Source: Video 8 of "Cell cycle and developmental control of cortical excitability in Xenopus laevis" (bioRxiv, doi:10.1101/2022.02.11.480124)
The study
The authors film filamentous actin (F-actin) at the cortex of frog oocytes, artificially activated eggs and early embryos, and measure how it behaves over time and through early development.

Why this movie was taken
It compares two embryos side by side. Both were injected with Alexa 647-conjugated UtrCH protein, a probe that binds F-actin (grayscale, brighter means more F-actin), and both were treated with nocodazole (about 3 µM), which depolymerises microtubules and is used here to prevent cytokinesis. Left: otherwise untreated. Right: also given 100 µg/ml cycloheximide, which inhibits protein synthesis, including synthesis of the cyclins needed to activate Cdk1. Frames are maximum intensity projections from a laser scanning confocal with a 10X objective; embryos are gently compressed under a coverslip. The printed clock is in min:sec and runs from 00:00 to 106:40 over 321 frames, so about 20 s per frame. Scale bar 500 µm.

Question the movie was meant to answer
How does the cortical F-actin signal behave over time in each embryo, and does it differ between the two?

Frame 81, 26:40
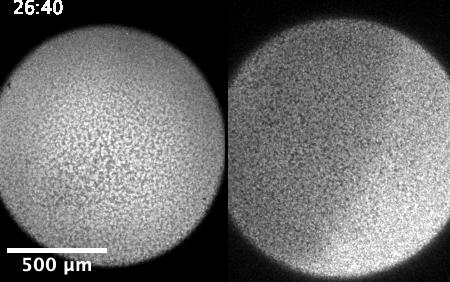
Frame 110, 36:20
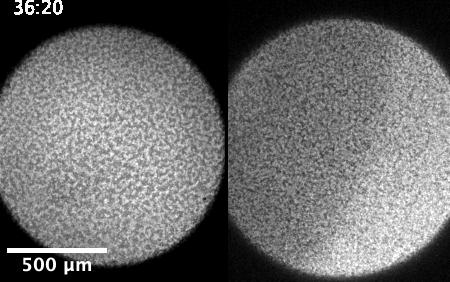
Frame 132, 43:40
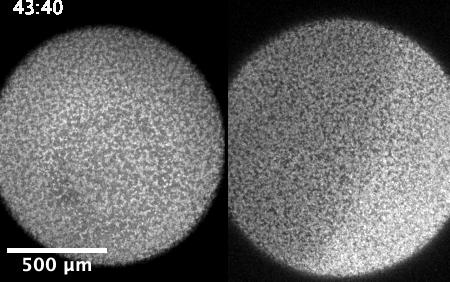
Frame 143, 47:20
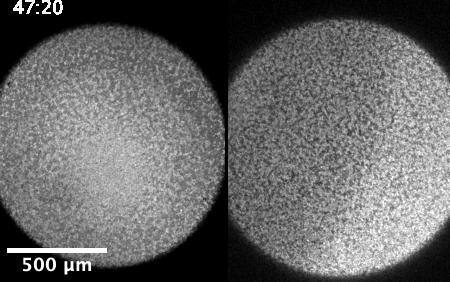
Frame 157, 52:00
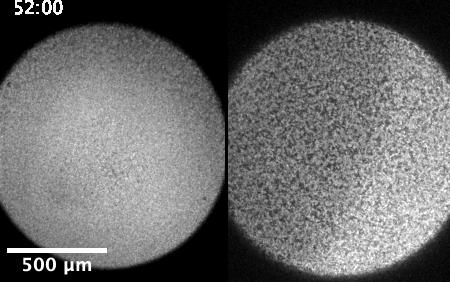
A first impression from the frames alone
Local waves keep gaining contrast and wavelength for over 85 minutes without new protein. Seen: after the single transition the mottle grows from fine and faint to coarse, deep-gapped and widely spaced (earlier notes: about threefold contrast, spacing about 40 to 65–75 µm), with no plateau by 106:40. If the oscillator had simply stopped in interphase, a steady pattern might be expected. Inference: a short-lived protein that limits Rho or actin excitability (a GAP, for instance) may be running down, or an interphase programme normally cut off by mitosis may be continuing. Slow change in focus or compression could contribute.

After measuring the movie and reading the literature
Actin waves keep coarsening in one arrested embryo
In the only frog embryo filmed here with protein synthesis blocked, surface actin waves became slower, broader and more contrasted for about 85 minutes after its last mitosis, but contrast and period were levelling off, the paper already plots the slowing, and the cause was not tested.

The cortex of early frog embryos carries waves of actin assembly that change through each cell cycle. One embryo here was also given cycloheximide, passed through one mitosis and stopped in interphase. The first reader saw its mottle keep growing in contrast and spacing. This is one embryo of one, and nothing in the data tests the cause.

What is seen: between the post-mitotic minimum near 18 min and the end, noise-corrected contrast rises from 0.073 to 0.189, period from 83 to 136 s, and patch scale from about 31 to 42 µm. Comparing 87-106 with 40-50 min, contrast and patch scale are higher in 16 of 16 tiles. Drift, saturation, sharper focus and display gain do not explain it, although patches near the pixel size must exaggerate the contrast gain.

The claim of no plateau fails for contrast, which slows fivefold and ends at 90-96% of a fitted asymptote. Period slows too, and patch scale flattens in the bright half. Against the embryo's own value before mitosis, final contrast is only a quarter higher. A period of 136 s lies within the range of normal cycling cells.

Late growth is mainly a shift in scale. After about 45 min, power at 17-32 µm is flat (within 15% in 14 of 16 tiles), while power above 57 µm rises 1.8- to 6.8-fold. Whether the rate of actin change is constant is unresolved: one measure levels off, another rises.

The source paper plots the period of this embryo approaching a maximum and calls such waves high in amplitude and clearly spaced. It does not plot contrast or spatial scale over time in the drug. Fig 4B, apparently a second treated embryo, shows assembly and disassembly falling after 40 min, which counts against generalising.

My best guess, at 0.55, is ordinary interphase change no longer reset by mitosis. Period and patch scale rise in untreated interphases in the same movie, and the authors plot amplitude and period rising for 47 min in one activated egg with translation intact. Against it, untreated amplitude plateaus early, and the treated embryo is slower and goes further. Loss of a labile Rho inhibitor fits in direction, since raising RGA-3/4 lowers period, width and amplitude in starfish oocytes, but no such protein was measured.

If it repeated, the use would be practical: the paper uses cycloheximide to standardise waves before measuring their area, yet here patch scale depends on time in the drug. Replicates at high magnification, and Cdk1 inhibition with translation intact, would decide.

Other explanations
1. Run-down of a short-lived inhibitor such as a RhoGAP (0.18). For: in PMC9206115 more RGA-3/4 lowers wave period, width and amplitude in starfish oocytes, so loss should raise all three. Against: part of the trend occurs with translation intact. Needs GAP levels or add-back; cannot be run here.
2. Other slow drug, ageing, probe or compression effect (0.15). The control shared nocodazole and imaging and does not drift comparably from cycle to cycle, which argues against those alone; one embryo, so not excluded.
3. Mainly optical (0.12). Early patches are near the pixel size (half-width 1.3 px), so coarsening itself raises measured contrast. But contrast also grows after 3x3 binning (0.059 to 0.165), and better focus is unsupported: edges do not sharpen and 17-32 µm power stays flat.
4. Bleach correction or display gain: rejected as main cause, since normalised contrast, period and patch size do not depend on multiplicative gain.

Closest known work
Nearest: the source preprint 10.1101/2022.02.11.480124 (opened), cited elsewhere as Swider et al. 2022; the journal version was not found in the collection. Same embryo, same period rise, 'high amplitude, clearly spaced' waves. Left as new: only the time course of contrast and patch scale, and the shift of power to long scales after about 45 min, in 1 embryo.
PMC10918254 (opened): summarises those results; period rises through interphase, amplitude peaks early and stays steady; no cycloheximide passage found.
PMC9206115 (opened): RGA-3/4 dose changes amplitude, width and period; no arrest time course.
PMC10659369 and PMC5636809: abstracts only, not opened. Bement et al. 2015: not found, not checked.

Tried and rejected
Better focus, compression, drift, saturation, repeated frames and display gain as main cause. Frame-difference 'rate' as evidence on assembly: it plateaus in normalised, noise-corrected form but rises in smoothed absolute form, so no claim about assembly rate is kept. Video 5 as a replicate: windows cross cleavage furrows. Video 4 as a measured replicate: fading, weak periodicity, flat patch size; only the authors' plot is used. Video 9 is brightfield; Video 10 was looked at as stills only. My 15-min period window blunts the control's minima (103 s against about 70 s in Fig 4A').

